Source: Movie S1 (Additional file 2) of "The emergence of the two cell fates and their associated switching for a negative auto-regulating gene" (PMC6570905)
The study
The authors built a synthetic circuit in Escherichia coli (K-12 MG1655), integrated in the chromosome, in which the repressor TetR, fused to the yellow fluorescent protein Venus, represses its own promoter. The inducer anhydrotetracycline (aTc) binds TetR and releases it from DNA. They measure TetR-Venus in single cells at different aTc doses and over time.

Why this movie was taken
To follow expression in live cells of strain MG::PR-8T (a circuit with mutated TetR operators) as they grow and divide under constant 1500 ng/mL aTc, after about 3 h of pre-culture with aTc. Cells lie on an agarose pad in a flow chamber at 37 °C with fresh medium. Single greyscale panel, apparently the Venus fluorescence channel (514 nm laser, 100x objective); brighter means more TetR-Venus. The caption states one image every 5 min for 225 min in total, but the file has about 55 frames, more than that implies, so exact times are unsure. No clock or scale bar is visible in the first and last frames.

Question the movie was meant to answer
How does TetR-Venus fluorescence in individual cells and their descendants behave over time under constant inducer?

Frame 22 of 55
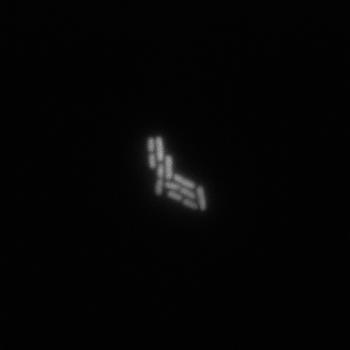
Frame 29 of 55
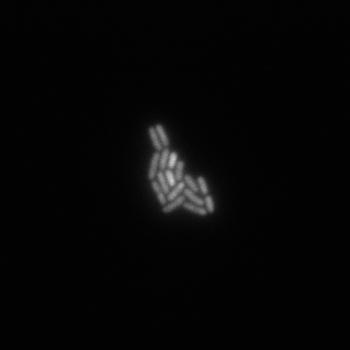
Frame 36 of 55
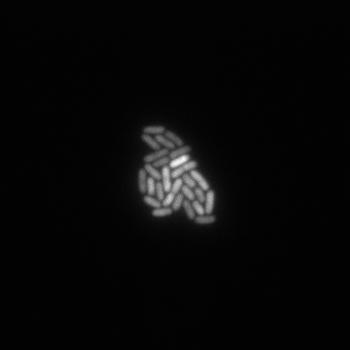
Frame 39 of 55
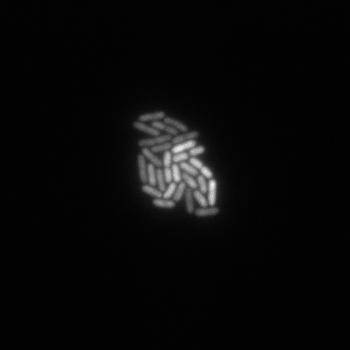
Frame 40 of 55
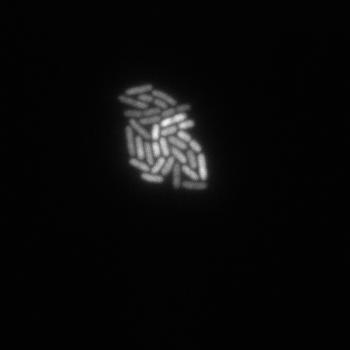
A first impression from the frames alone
Sisters brighten together just after being born short, and then divide late. Seen: their mother is unremarkable at frame 22 and has divided by frame 24 into two short cells. Both are clearly brighter by frame 25, while cells beside them are not. They elongate slowly and divide only near frames 38-39 and 41, about 15-17 frames after birth. Inference: one event before septation (a burst of mRNA, a rise in internal aTc or a growth check) was shared by both daughters, since separate daughters would not start together by chance. Small birth size suggests the growth slowdown may have begun in the mother, before the visible rise. Venus maturation would delay the rise after synthesis.

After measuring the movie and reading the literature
Two sister bacteria brighten while growing slowly
In one colony, two sister bacteria that brighten after birth gain fluorescent protein at an ordinary pace but lengthen only about half as fast, so in these two cells the protein probably builds up because it is diluted less.

The limits first. The evidence is one sister pair here and one similar pair in one of two other movies. No transcription reporter or independent size measure exists, so the mechanism is inferred.

In the movie, one E. coli cell divides at frame 23 into two short daughters (12.7 and 14.2 px, usual 16.8) that brighten and divide 15-17 frames later. Their brightening outranks 13 of 13 comparison tracks. The observation is confirmed, with one correction: the quick jump in the first two frames (1.11-1.18 of the mother) is not by itself special, because two of three control divisions step to 1.13. The sisters differ because their rise lasts.

The first reader proposed one event before septation, perhaps a slowdown already under way in the mother. The slowdown part fails: the mother elongated at 0.069 per frame, like her sister at 0.071, and simply divided at a shorter length, which explains the small newborns. Both daughters then elongated at 0.036 and 0.040, slower than 13 of 13 comparison tracks, while total fluorescence rose at 0.062 and 0.066, within the ordinary 0.069 +- 0.013. An aperture sum agrees, 0.059 before and 0.060 after frame 25. With unrefined hand axes one sister falls inside the ordinary range, and a short synthesis step at frames 22-25 remains possible. Reduced dilution is the best explanation for this pair.

It is not this colony's rule. Only 2 of 6 brightening tracks clearly fit; another, F1, raised its production as well, and growth does not predict brightening across 20 tracks (p 0.23). In Movie S2 a bright pair is also slow with ordinary accumulation, but its mother was already slow.

The source paper outlines this mother and one sister in Fig. 4B and plots that lineage in Fig. 4A left (my trace, r = 0.984 at zero lag). It considers growth dilution and sets it aside because growth is comparable in both states. Its own bright cycle is 70 min against 35-45 before, and its division mark, 130 min, is later than the septum at 110 min. Its figures S8-S10 could not be opened.

Sisters sharing growth and fluorescence is known (the nearest paper), as is slow growth concentrating protein. What is left as new is a specific, small challenge to how one published trace was read. Why both daughters slowed is unknown.

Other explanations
1) Shared expression burst before septation (first reader). For: both sisters rise within 1-2 frames; production per length above the comparison mean. Against: mother and aunt already had it, no lasting rise in total rate, and control divisions show a similar brief step. As main cause about 0.2. Deciding test, an mRNA or second-promoter reporter, cannot be run here.
2) Slowdown began in the mother. Came out against in this movie: M 0.069 vs N 0.071. Holds in Movie S2's pair.
3) High TetR-Venus or aTc burden slows growth. Would need brightness first; here slowing starts near mother-level brightness and equally bright M and N grew normally. Order not resolved at 5 min. About 0.1 as initiator.
4) Optical or focus artefact. Widths ordinary, no colony gain step. Under 0.05. Bright field is not available to test length independently.
5) Two independent events. Sister similarity in d ln I: p 0.014 over 7 pairs, but p 0.13 for the 6 pairs without this one. A shared cause is therefore suggested by one pair, not shown as a rule.

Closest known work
Nearest: PMC7932692 (opened). E. coli sisters share growth rate and fluorescence after division; fluorescence is identical just after separation and diverges within two cycles. Same: sisters share state. Differs: not an autorepressor; passages read show no joint slow-and-bright event.
PMC6297224 (opened): slow-growth, high-RpoS pulses; growth dilutes RpoS and RpoS slows growth. Same coupling, different gene and cause.
PMC6192656 (opened): theory of growth noise reaching all proteins by dilution; discusses Kiviet et al. No sister case in the passages read.
PMC4750204 (opened): concentration rises when dilution is weak early in a normal E. coli cycle; may explain part of the step at birth seen also in controls A and B.
PMC9518899 (opened): model where growth feedback gives bistability without positive feedback.
Source PMC6570905 (opened): plots one sister.
Left as new: only that in this published example lineage both daughters elongate at about half rate while total TetR-Venus rises ordinarily, against the authors' statement for that figure.

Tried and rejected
Automatic segmentation over-split cells; hand-placed axes with refined ends were used. I placed them knowing which cells were the sisters (not blind).
Some refined ends failed (C1 f22, B f20, B1 f26, Q f42, T f38); robust slopes gave the same ranking.
One robustness script crashed on a missing track and was rerun.
Colony-wide rule: growth vs brightening n.s. (rho -0.28, p 0.23); growth vs mean brightness rho -0.47, p 0.04 on non-independent tracks. Not claimed.
General sister concordance: not supported without this pair.
The jump at birth as special to this pair: rejected, controls A and B step by up to 1.13.
The stated 225 min does not fit 55 frames; Fig. 4A's 0-270 min does.

